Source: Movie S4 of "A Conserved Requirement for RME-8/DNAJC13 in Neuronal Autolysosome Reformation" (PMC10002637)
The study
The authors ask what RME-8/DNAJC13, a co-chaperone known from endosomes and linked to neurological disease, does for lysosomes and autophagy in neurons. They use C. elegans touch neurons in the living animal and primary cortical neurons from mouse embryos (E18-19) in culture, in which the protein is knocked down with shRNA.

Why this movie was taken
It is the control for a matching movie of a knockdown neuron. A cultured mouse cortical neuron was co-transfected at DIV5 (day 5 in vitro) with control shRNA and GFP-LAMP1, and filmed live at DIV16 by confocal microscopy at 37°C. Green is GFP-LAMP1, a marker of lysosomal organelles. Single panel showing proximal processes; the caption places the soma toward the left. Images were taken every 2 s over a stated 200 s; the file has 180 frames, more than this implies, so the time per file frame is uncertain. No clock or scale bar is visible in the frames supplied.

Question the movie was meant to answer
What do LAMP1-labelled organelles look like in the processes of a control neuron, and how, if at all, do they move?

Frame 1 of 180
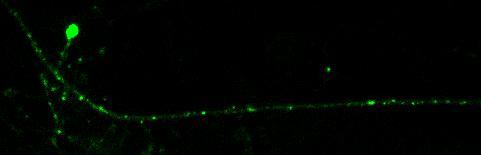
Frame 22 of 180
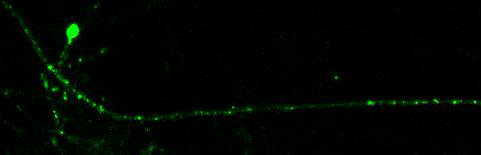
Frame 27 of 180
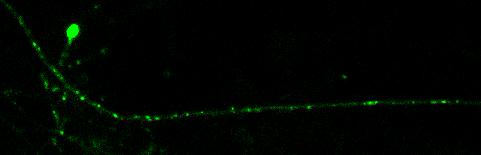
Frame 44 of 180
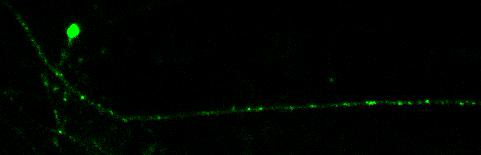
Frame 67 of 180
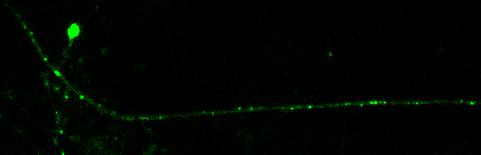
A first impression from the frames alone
One lone LAMP1 organelle explores an unseen, branched route for the whole movie. Seen: the punctum shuttles along one line, turns off it at about a right angle at frames 21-22, and waits in the side path to about frame 41. It then comes back through the same corner by frame 44-47, reverses several times on the original line, follows a wide arch after about frame 124, and stops near the long process from frame 169. Return through the same corner is strong evidence for a guiding structure, probably a thin neurite with a branch. The structure has no visible LAMP1 haze and very little other cargo, unlike the main process. Inference: the organelle may be sampling a branch and rejecting it, in a mixed-polarity or very thin neurite. It could instead lie in a different cell, even a glial cell that took up labelled material. Its repeated reversals contrast with the more persistent runs in the long process.

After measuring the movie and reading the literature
Lone lysosome shuttles along a faint thin track
One lysosome that seems to wander through empty space in a movie of a control mouse neuron follows very thin, barely visible lines that were there before it arrived and that also carry at least two other spots, so this is probably ordinary back-and-forth transport in a fine cell process.

What cannot be tested comes first. The file has no cell fill, transmitted light or marker, so the owner of the track, its motors, and whether the corner is a branch or a crossing remain unknown. The event is one punctum making one return in one control movie.

The movement is real. Tracking shows the spot shuttling on a vertical leg, turning a corner at frames 21-22, staying in a side leg to about frame 42 and returning through the corner by 43-46. It reverses again several times, follows an arch from about frame 122 and halts from about 169. It is dim on the arch and lost at 130-131, so identity there is inferred.

The space is not empty. Before the spot reached the arch, averaged frames already show a faint line under it. All five pieces of that line score higher than every one of 1,000 random placements on empty background; an earlier test that allowed overlap with real structures gave 2.1%. At least two other spots travel on connected lines: one runs toward the corner in frames 61-72 and parks, one drifts along a branch at right. The claims of no haze and very little other cargo are therefore wrong, while the guess of a guiding structure is supported.

Some measurements go the other way. Passages on the vertical leg differ sideways by up to 3 px, more than localisation error and not explained by the steady field drift. The track may flex, or there may be two. Movement was clearly directed in only two of six epochs; two were near diffusive, one confined and one arrested. The line linking the corner to the long process is weak beside that bright process. Haze next to the vertical leg may be compression residue.

The best explanation is ordinary two-way transport in a thin, dim neurite (about 75%), with a process of another cell, including glia, as the main rival (about 20%). The knockdown movie has similar faint processes, and a lone spot reverses on one of seven drawn paths, but no corner return was seen.

The paper reports mainly retrograde movement and does not mention this spot; Figs 4 and 7 contain no motility data. Two-way LAMP1 transport is documented, as is turning or pausing of synaptic vesicles at a worm branch point. What remains new is a single example, and branch sampling is a description, not a result.

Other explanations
(1) Process of another cell, including glia, about 20%. For: hazy cell-like body near (285,48), about 40 px from the vertical leg; no marker; near-diffusive motion in 2 of 6 epochs. Against: thin line-like connected routes leading toward the long process; no visible link to the hazy body. (2) Moving process tip or filopodium, about 3%. For: sideways shift of the vertical leg. Against: line ahead of the spot. (3) Drifting debris, about 2%. For: the imperfect vertical retrace. Against: return through the corner, pre-existing ridge, halt with 0.3-0.4 px jitter. Cross-cutting: codec ghost cannot explain the arch ridge, which precedes the spot by more than 60 frames, but could explain haze at the vertical leg. Two puncta joined at 130-131 is possible (about 10%); the corner return (21-46) would be unaffected.

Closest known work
Nearest: PMC10576257 (passages opened): LAMP1-GFP vesicles in human iPSC-derived axons move bidirectionally without directional bias. Same marker and movement; differs in using isolated axons and not describing branch entry in the passages read. PMC11234195 (passages opened): presynaptic vesicles pause, turn or go straight at the C. elegans PLM branch point. Same kind of route choice; other cargo and animal. PMC10035078 (passages opened): RAB7 late endosomes in dendrites move about 50:50, in mixed-polarity microtubules. PMC9718525 (passages opened; abstract): LAMP1 organelles move both ways in mouse cortical axons in vivo. Left as new: one example of a LAMP1 punctum entering a side leg and leaving by the same corner, not found in title/abstract searches.

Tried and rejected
Field drift as cause: 3-4.4 px over the movie, against a 100 px excursion. Duplicate or spliced frames: consecutive differences 1.8-2.7, none near zero. Cargo-free, unlabelled route: rejected. Null test with overlap allowed (2.1%) was replaced by one excluding known structures and the route (0 of 1,000); allowing up to 25% overlap gave 0.2% above the weakest piece. Per-row peak of the descending leg was too noisy to use. Reversal contrast with the long process: not quantified; its kymograph has parked, leftward and some rightward traces. Speeds in um/s: not given, no scale bar and uncertain interval.

